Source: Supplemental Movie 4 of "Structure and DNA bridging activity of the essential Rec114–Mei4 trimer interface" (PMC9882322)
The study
Rec114 and Mei4 are needed to form the DNA breaks that start meiotic recombination. The authors study a minimal complex, the C-terminal part of budding yeast Rec114 with the N-terminal part of Mei4 (called RM-TDB), made in E. coli, using structure prediction, NMR, DNA-binding assays and single-molecule imaging.

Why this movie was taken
It is part of the optical-trap experiments on purified molecules; there are no cells. Two streptavidin-coated beads (4.89 µm) are held in laser traps and joined by biotinylated lambda DNA, in a channel with 20 nM RM-TDB, with flow on. DNA is stained with SYTOX Orange; RM-TDB is partly labelled with the dye LD650 on Mei4. The colours are not explained in the text; blue/cyan appears to be the DNA channel and yellow the protein channel. Single panel, scanning confocal. The printed clock runs from 00:00 to 01:27, apparently min:s. Scale bar 2 µm.

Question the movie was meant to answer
Does RM-TDB bind to a stretched DNA tether, and if so where, when and in what manner over time?

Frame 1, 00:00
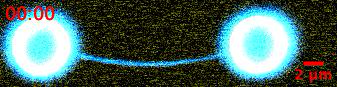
The system is a single lambda DNA molecule, about 48.5 kb, held by its biotinylated ends between two streptavidin beads and bathed in 20 nM RM-TDB. In other work, Rec114 and Mei4 form a complex of two Rec114 and one Mei4 that binds DNA; at full length, Rec114-Mei4 forms dynamic, reversible assemblies with DNA, proposed to build nucleoprotein condensates on meiotic chromosomes that gather the break machinery and control Spo11 dimerization [PMC13233820]. RM-TDB keeps the part where the Rec114 C-termini hold the Mei4 N-terminus. The experiment asks whether this core alone can load onto DNA, and whether it coats the duplex, binds at scattered sites or builds clusters that grow, move or compact it.

At the start, the DNA is intact and apparently bare. SYTOX Orange stains it as one continuous, fairly even strand, with no bright knot that would suggest local compaction. The strand bows smoothly to one side, as expected when flow drags on it; because it spans roughly lambda's contour length, it is probably nearly extended, with little slack. The LD650 signal in the buffer is a sparse speckle, probably mostly free labelled complex, so some RM-TDB seems to be in the channel already. The strand carries only a faint signal above it, at a level that bleed-through from the DNA stain would explain. Because only part of the RM-TDB is labelled, a few unlabelled or short-lived binders could be missed, but no stable labelled assembly is present yet.

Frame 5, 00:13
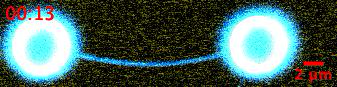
The DNA has not visibly responded in its first 13 seconds with RM-TDB. No labelled complex has built up on it: the LD650 signal along the strand stays at its starting level, and no spot persists at one place. The strand also keeps the same bow between the beads, so nothing is measurably shortening it or bridging distant segments. SYTOX Orange staining varies only within its usual flicker, which gives no sign of local compaction or dye displacement.

With thousands of potential sites on lambda DNA, a tight, fast binder at its full 20 nM would probably have begun to coat the duplex by now. The lag could mean that single complexes bind too briefly to be seen, or that stable loading needs several to come together. However, although the steady speckle in the buffer suggests that some labelled protein is present, it may not yet have reached its full concentration around the tether, and these frames cannot separate these possibilities.

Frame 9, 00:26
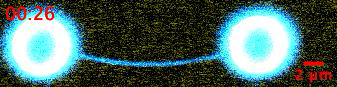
RM-TDB still forms no visible stable assembly on the DNA at 26 seconds. The LD650 signal along the strand has not risen, and no spot stays at one site from scan to scan. The beads, whose surfaces probably carry extra DNA as well as streptavidin, have not clearly gained LD650 signal either, so no surface in view is yet collecting much labelled protein. SYTOX Orange staining stays continuous, with only flicker, and the bow is unchanged, so flow drag and tension in the DNA remain balanced, with no measurable shortening.

The longer lag weakens the idea of rapid, tight coating. Contacts too brief or too sparsely labelled to detect remain possible, and so does a protein concentration still below its final value.

Because the tether is close to its full length, even allowing for the lengthening that SYTOX Orange intercalation causes [PMC4557362], distant segments have little slack to meet. The lack of compaction therefore says little about whether RM-TDB can bridge DNA.

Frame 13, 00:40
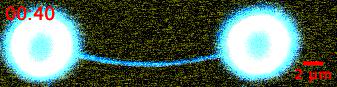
Labelled RM-TDB begins to accumulate on both beads, while the DNA between them stays bare. From about 00:30 the LD650 signal at the bead surfaces rises, and by 00:40 it is clearly stronger on both, while the SYTOX Orange rim shows no matching rise. The bead surfaces are probably capturing protein delivered by the flow, either through extra DNA carried on them or by nonspecific adsorption. The buffer speckle also rises a little over the same seconds, as if a fresher supply of protein has reached the tether.

The suspended duplex does not follow. The LD650 signal along it has not risen, no spot stays at one site, and it keeps its even SYTOX Orange staining and its bow. Late arrival of protein therefore becomes a weaker explanation for the bare strand.

At 00:30 a bright LD650 streak, one scan line thick, also runs about 12 µm from the edge of one bead across most of the gap on the upstream side of the tether (judging by the bow), fading as it goes, and is gone by the next scan. A labelled aggregate passing through is possible, but a small particle crossing the scan would light only a short stretch of a line, so a detector or bead-edge artefact is at least as likely. It gives no sound evidence that clusters are forming in solution.

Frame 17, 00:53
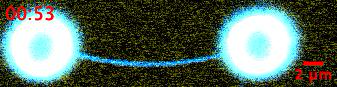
RM-TDB keeps collecting on the beads but not on the suspended DNA. The LD650 signal on both bead surfaces climbs further after 00:40 and then slows by about 00:46 to 00:53. Along the strand, no LD650 spot stays at one site from scan to scan, SYTOX Orange staining only flickers, and the unchanged bow means that nothing is measurably shortening the DNA. The streak seen at 00:30 has not recurred.

Protein is thus reaching this part of the channel and sticking to surfaces within a few micrometres of the bare duplex, so absence of protein is no longer a good explanation for the lag. The substrate itself may matter. If stable binding needs one complex, or several, to contact two DNA segments at once, a single nearly extended duplex would offer few such sites, whereas crowded DNA on a bead would offer many. This is a guess, because the bead signal could also be plain adsorption. SYTOX Orange intercalation might hinder binding further. Faint, scattered binding could be hidden under the bright DNA signal, so what is excluded is a bright, lasting cluster or a dense coat, not all binding.

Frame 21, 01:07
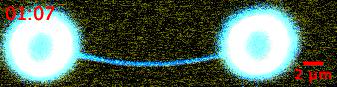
RM-TDB still shows no stable assembly on the DNA at 67 seconds. No LD650 spot stays at one site from scan to scan, and SYTOX Orange staining along the strand varies no more than its usual flicker. The beads hold the LD650 signal they gained earlier with little further increase, so protein captured there is retained while the neighbouring duplex remains bare. No off-DNA streak like the one at 00:30 appears in this interval.

The unchanged bow is informative because a nearly extended strand needs very little extra length to bend this far. Taking up even a few hundred nanometres of DNA into loops or a cluster would probably flatten it noticeably, so any unlabelled or faint complexes on the strand are not condensing much of it.

More than a minute without loading, including about half a minute since the beads began to collect protein, makes rapid coating of this duplex at 20 nM increasingly unlikely. It does not tell us whether the barrier is slow nucleation, weak contacts that dissociate quickly, or a taut, dye-loaded single duplex that is a poor substrate.

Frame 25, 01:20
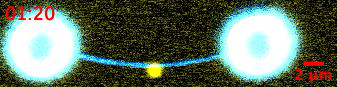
RM-TDB makes its first apparent lasting contact with the suspended DNA, and as one large assembly rather than a coat. No LD650 spot is visible at mid-tether at 01:17, yet by 01:20 a bright, round one, about 1.5 µm across as displayed, touches the strand. Its round shape across many scan lines means it stayed nearly still while scanned, so it is probably held by the DNA. LD650 signal on the beads has also begun to climb again since about 01:10, so labelled protein is probably still being delivered.

Full brightness within one scan interval, with no faint precursor, favours a cluster or aggregate formed in solution, or shed from a surface upstream, and caught from the flow over gradual nucleation on the duplex, although very fast growth remains possible. Its centre lies about 0.5 µm downstream of the strand, as if hanging from it by one side. The strand itself moves downstream by about 0.1 µm beside the cluster and slightly less toward the beads, while the beads hold their place. That is what added drag on the cluster would do, though a change in flow could contribute. The DNA remains intact and otherwise unlabelled.

Signal saturation exaggerates the cluster's size, and one scan cannot establish stable binding or exclude a contaminant.

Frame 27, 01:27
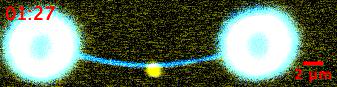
RM-TDB's large assembly stays attached to the DNA, turning the single-scan contact at 01:20 into retention for about 7 seconds under flow. The saturated LD650 spot remains at mid-tether in three successive scans, shifting along the strand by only about 0.1 µm, no more than expected from jitter. It is therefore probably anchored, perhaps by many weak DNA contacts acting together, rather than sliding freely. Its centre still lies about 0.5 µm to the downstream side, as if flow pulls it away from its attachment.

The DNA carries this load without breaking or shortening. It keeps the slightly deeper bow it took on at 01:20, about 0.1 µm further downstream beside the cluster, in all three scans. Compaction would pull the strand flatter, so the change is in the direction of added drag on a tethered particle, not of DNA being reeled in.

The assembly neither spreads nor visibly grows, though saturation could hide added protein, and no second site forms, even as LD650 signal on the beads keeps rising. Abrupt arrival followed by constant size continues to favour capture of a preformed cluster over progressive growth on DNA. This movie thus shows one late, localised, persistent association, but cannot establish sequence preference, binding lifetime or whether the cluster is a functional condensate or a nonspecific aggregate.

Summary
RM-TDB keeps the part of the complex where the Rec114 C-termini hold the Mei4 N-terminus. In other work the full-length proteins form DNA-dependent condensates proposed to gather the break machinery [PMC13233820]. Here the core meets one nearly extended lambda DNA under flow. From 00:00 to 01:17 the duplex acquires no stable labelled protein: SYTOX Orange staining stays continuous and no LD650 spot persists on the strand. Protein is nevertheless present. LD650 speckle fills the buffer from the start, and from about 00:30 labelled protein accumulates on both beads, levels off by about 00:53 and climbs again after about 01:10. A one-line LD650 streak at 00:30 may be an aggregate or an artefact. Between 01:17 and 01:20 a single large LD650-labelled assembly appears at mid-tether, already at full brightness, and it remains until the movie ends at 01:27. It sits on the downstream side of the DNA, neither spreading nor measurably moving. The DNA shifts about 0.1 µm further downstream beside it, consistent with added drag, and is neither broken nor appreciably compacted. Capture of a preformed cluster explains this abrupt arrival best, though growth within one scan interval remains possible.

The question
The movie answers the question partly. RM-TDB can associate with a stretched DNA: the frames at 00:00, 00:26, 00:53 and 01:07 show no stable assembly, whereas those from 01:20 to 01:27 show one at mid-tether, retained under flow for about 7 seconds. The manner is one abrupt, localised attachment of a large assembly, without visible coating, gradual growth, sliding or DNA compaction. The bare strand is not explained by lack of protein, at least after 00:30, because the beads were collecting it. One event cannot establish sequence preference, affinity, binding lifetime or functional relevance. Faint or unlabelled complexes could be missed, and without a protein-free or binding-mutant control, a fluorescent contaminant or nonspecific aggregate is not excluded.

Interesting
1. RM-TDB collects on the beads while the duplex beside them stays bare. The beads may carry crowded DNA that lets complexes contact several segments, or protein may simply adsorb to them. In a companion movie of the same study, thicker DNA arms, probably of several duplexes, gain LD650 signal within about half a minute while a thin arm stays bare, which fits a preference for neighbouring duplexes. Confidence is high for the bead signal, low to moderate for the cause. DNA-free beads and one versus two parallel duplexes at the same tension would test it.

2. The assembly's centre lies about 0.5 µm to one side of the DNA, near the lowest point of the bow, and little SYTOX Orange signal is evident within it. The DNA may touch its surface rather than thread through it, leaving most binding sites free to capture other DNA. Confidence is low to moderate: channel misalignment looks too small in the companion movie to explain the offset, but saturation could mislead, and the site may be set by flow, chance or sequence. Unsaturated imaging, flow reversal, oriented DNA and offering a second DNA would test this.

3. Loading on the strand is all-or-none: over a minute with no visible precursor, then one large cluster. In another companion movie a labelled spot beside a bead brightens gradually over about a minute, so assembly by growth can be seen when it happens. Multivalent contacts may retain clusters while single complexes escape. Confidence is moderate for the pattern, low for the cause. Fast line scans at lower laser power, protein titration, aggregate removal, DNA-binding mutants and slack, dye-free DNA would help.

